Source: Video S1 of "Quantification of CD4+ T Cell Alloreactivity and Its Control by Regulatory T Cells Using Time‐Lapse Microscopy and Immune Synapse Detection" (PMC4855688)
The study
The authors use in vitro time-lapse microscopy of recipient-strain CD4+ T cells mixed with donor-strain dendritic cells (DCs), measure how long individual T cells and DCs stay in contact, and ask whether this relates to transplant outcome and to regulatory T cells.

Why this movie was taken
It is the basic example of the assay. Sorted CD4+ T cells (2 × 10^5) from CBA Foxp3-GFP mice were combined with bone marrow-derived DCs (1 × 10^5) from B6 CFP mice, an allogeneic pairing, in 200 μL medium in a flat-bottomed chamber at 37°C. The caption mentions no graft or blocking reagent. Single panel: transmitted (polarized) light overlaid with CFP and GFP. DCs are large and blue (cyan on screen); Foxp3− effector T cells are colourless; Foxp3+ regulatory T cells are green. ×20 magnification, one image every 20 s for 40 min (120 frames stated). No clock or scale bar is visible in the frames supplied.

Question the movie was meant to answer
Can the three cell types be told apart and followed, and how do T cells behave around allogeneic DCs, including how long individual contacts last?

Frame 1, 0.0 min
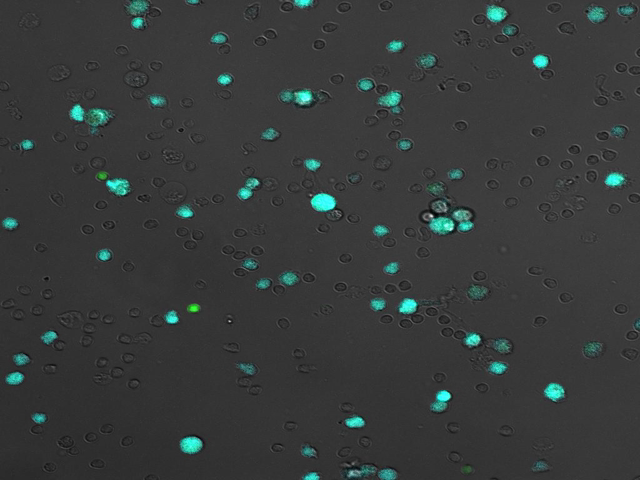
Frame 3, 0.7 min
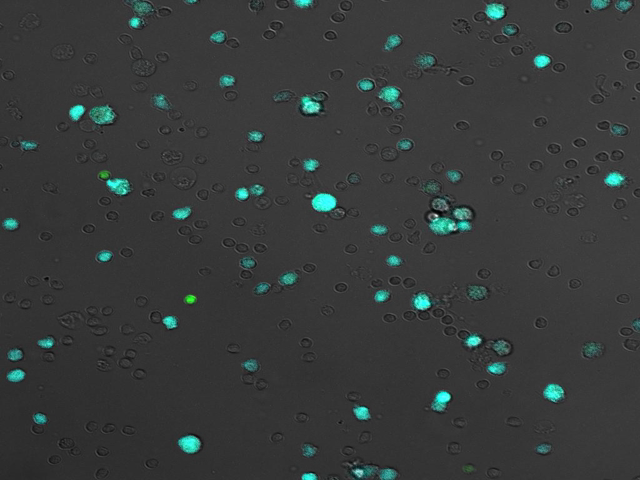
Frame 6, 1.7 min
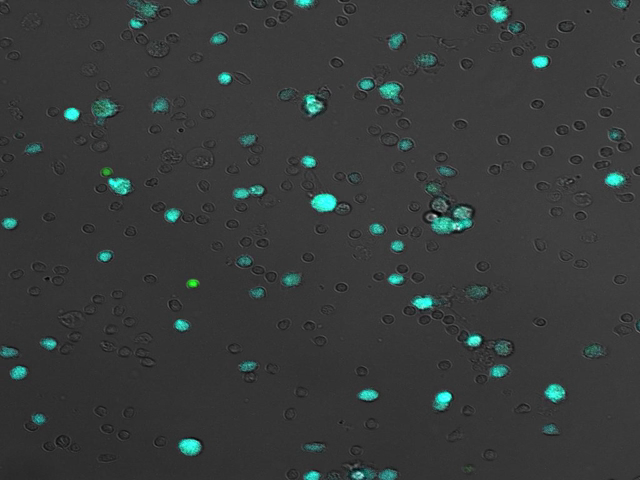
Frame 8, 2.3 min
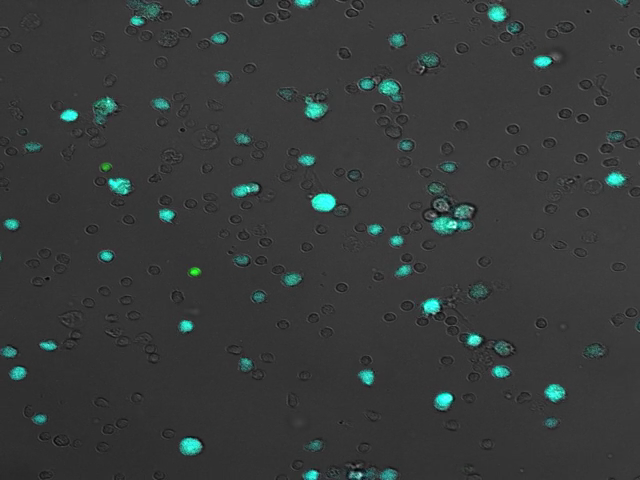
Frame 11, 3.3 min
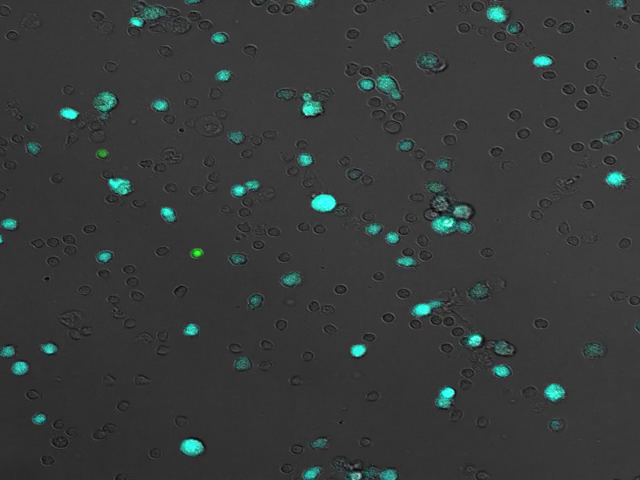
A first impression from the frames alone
The roaming DC and the DC released from the chain are probably the same cell, docking serially on DC groups. Seen: the DC that loses T-cell partners at 5-8 min can be followed through its two-lobed form at 11.3 min into the chain position next to the large DC by about 12.3 min. The DC in that position leaves at about 26 min, drifts onward, reaches another DC pair by about 32.3 min and remains there. The notes treat these as separate stories. If one cell, it repeatedly loses T cells within minutes but stays about 13 min at one DC group and over 7 min at another. That suggests stronger DC-DC than DC-T-cell retention in the same cell, although obstruction by the groups remains possible.

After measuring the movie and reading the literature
A drifting dendritic cell lodges on two groups
One dendritic cell parks at two groups of dendritic cells in turn, but most loose cells in this movie are carried the same way and 4 of 18 T cells stayed in the same pocket at least as long, so its long stops need not mean that dendritic cells hold each other better than they hold T cells.

The first reader suspected that the roaming dendritic cell (DC) and the DC later released from the chain are one cell. They are. Full-rate crops show it rising from below, reaching the chain at about 9 min, becoming two-lobed, re-forming and settling beside the large DC. It leaves through a gap at 26 min while its neighbours stay, meets a DC pair at 32 min and is still there at 40 min. The track has a position in all 121 frames.

The conclusion that it holds to DCs better than to T cells is not established. The tests that would decide it, passive beads, still fluid or adhesion blockers, do not exist here. One measurement favours the first reader: counting direct contact at 6 px, none of 10 T cells touching this DC matched its contact with DCs, and its stop at the pair was contact in 24-25 of 25 frames.

Three measurements weaken it. First, most loose cells travel the same way: 99.1% of moving T-cell steps point up-screen, as do 10 of 13 other mobile DC track pieces, though 3 do not. The roaming DC goes the same way and faster, so it overtakes T cells, which may shorten those contacts. Second, 4 of 18 T-cell tracks in the chain pocket stayed at least as long as the DC's 820 s; the other 14 stayed 40-340 s. Lodging there is thus possible for T cells, but most did not match the DC. These T cells can adhere, so they are not passive beads. Third, its contact at the chain is intermittent: 18, 34 or 48 of 51 frames, depending on tolerance. One T cell touched it on and off over 640-740 s.

Evidence against simple obstruction also remains. Stalled T cells across the field show no clear upstream bias (9 of 16), pooled DC steps are only weakly directional (resultant 0.16), and the chain stop lies in a gap between DCs, not plainly upstream. My earlier point about passing an isolated DC is withdrawn, since the edge gap never fell below 8 px.

In Video S2 one round CFP+ cell drifts right, parks beside a DC for 17-19 min and continues. That repeats parking and release once, not serial docking.

Drift with lodging, plus some adhesion, is my best explanation at about 70%. Whether drift is flow or tilt is untested. The paper already excludes T cells caught passively in DC clusters, and Figures 1-6 plot no DC-DC times. What remains is a modest caution about reading dwell time in this movie.

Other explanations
1. Stronger DC-DC than DC-T retention: for, contact counts above and two long stops. Against, 4 of 18 T cells dwell as long in the pocket, T28 touched this DC intermittently over 640-740 s, and anchored groups are compared with drifting T cells; n = 1 DC, 2 stops. About 15%.
2. Active crawling or attraction to groups: for, lobed shapes, speed above that of T cells. Against, shared direction. About 12%.
3. Identity swap: for, two tracker breaks and varying CFP. Against, full-rate continuity. About 3%.

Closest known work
PMC4855688 (source, opened): nearest; recognises T cells caught passively in DC clusters. Differs: no DC followed from group to group.
PMC2726439 (opened): parent assay; attributes some T-DC encounters to active and passive movement of T cells and DCs, and most probably to grabbing by DC extensions. Differs: no serial DC docking in the passages read.
PMC6783514 (opened): human monocyte-derived DCs form homotypic clusters, reduced by anti-CD18. Differs: endpoint culture, no single-cell dwell.
Left as new: only one DC's two-stop itinerary and the directional drift in this movie.

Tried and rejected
Identity swap and stage drift: rejected. Withdrawn from my first version: that the DC passed an isolated DC without sticking (edge gap never below 8 px, so no contact shown); that it parks on the drift-facing side of both groups (only the pair fits); that T cells in general dwell equally (only 4 of 18). Failed measurements: S2 T-cell tracking (1-15 detections per sampled frame after the first), so S2 drift rests on DC tracks, 73% of 255 moving steps rightward; cross-correlation missed the drift visible in S1. Literature searches found no serial DC docking report; a check was irrelevant.

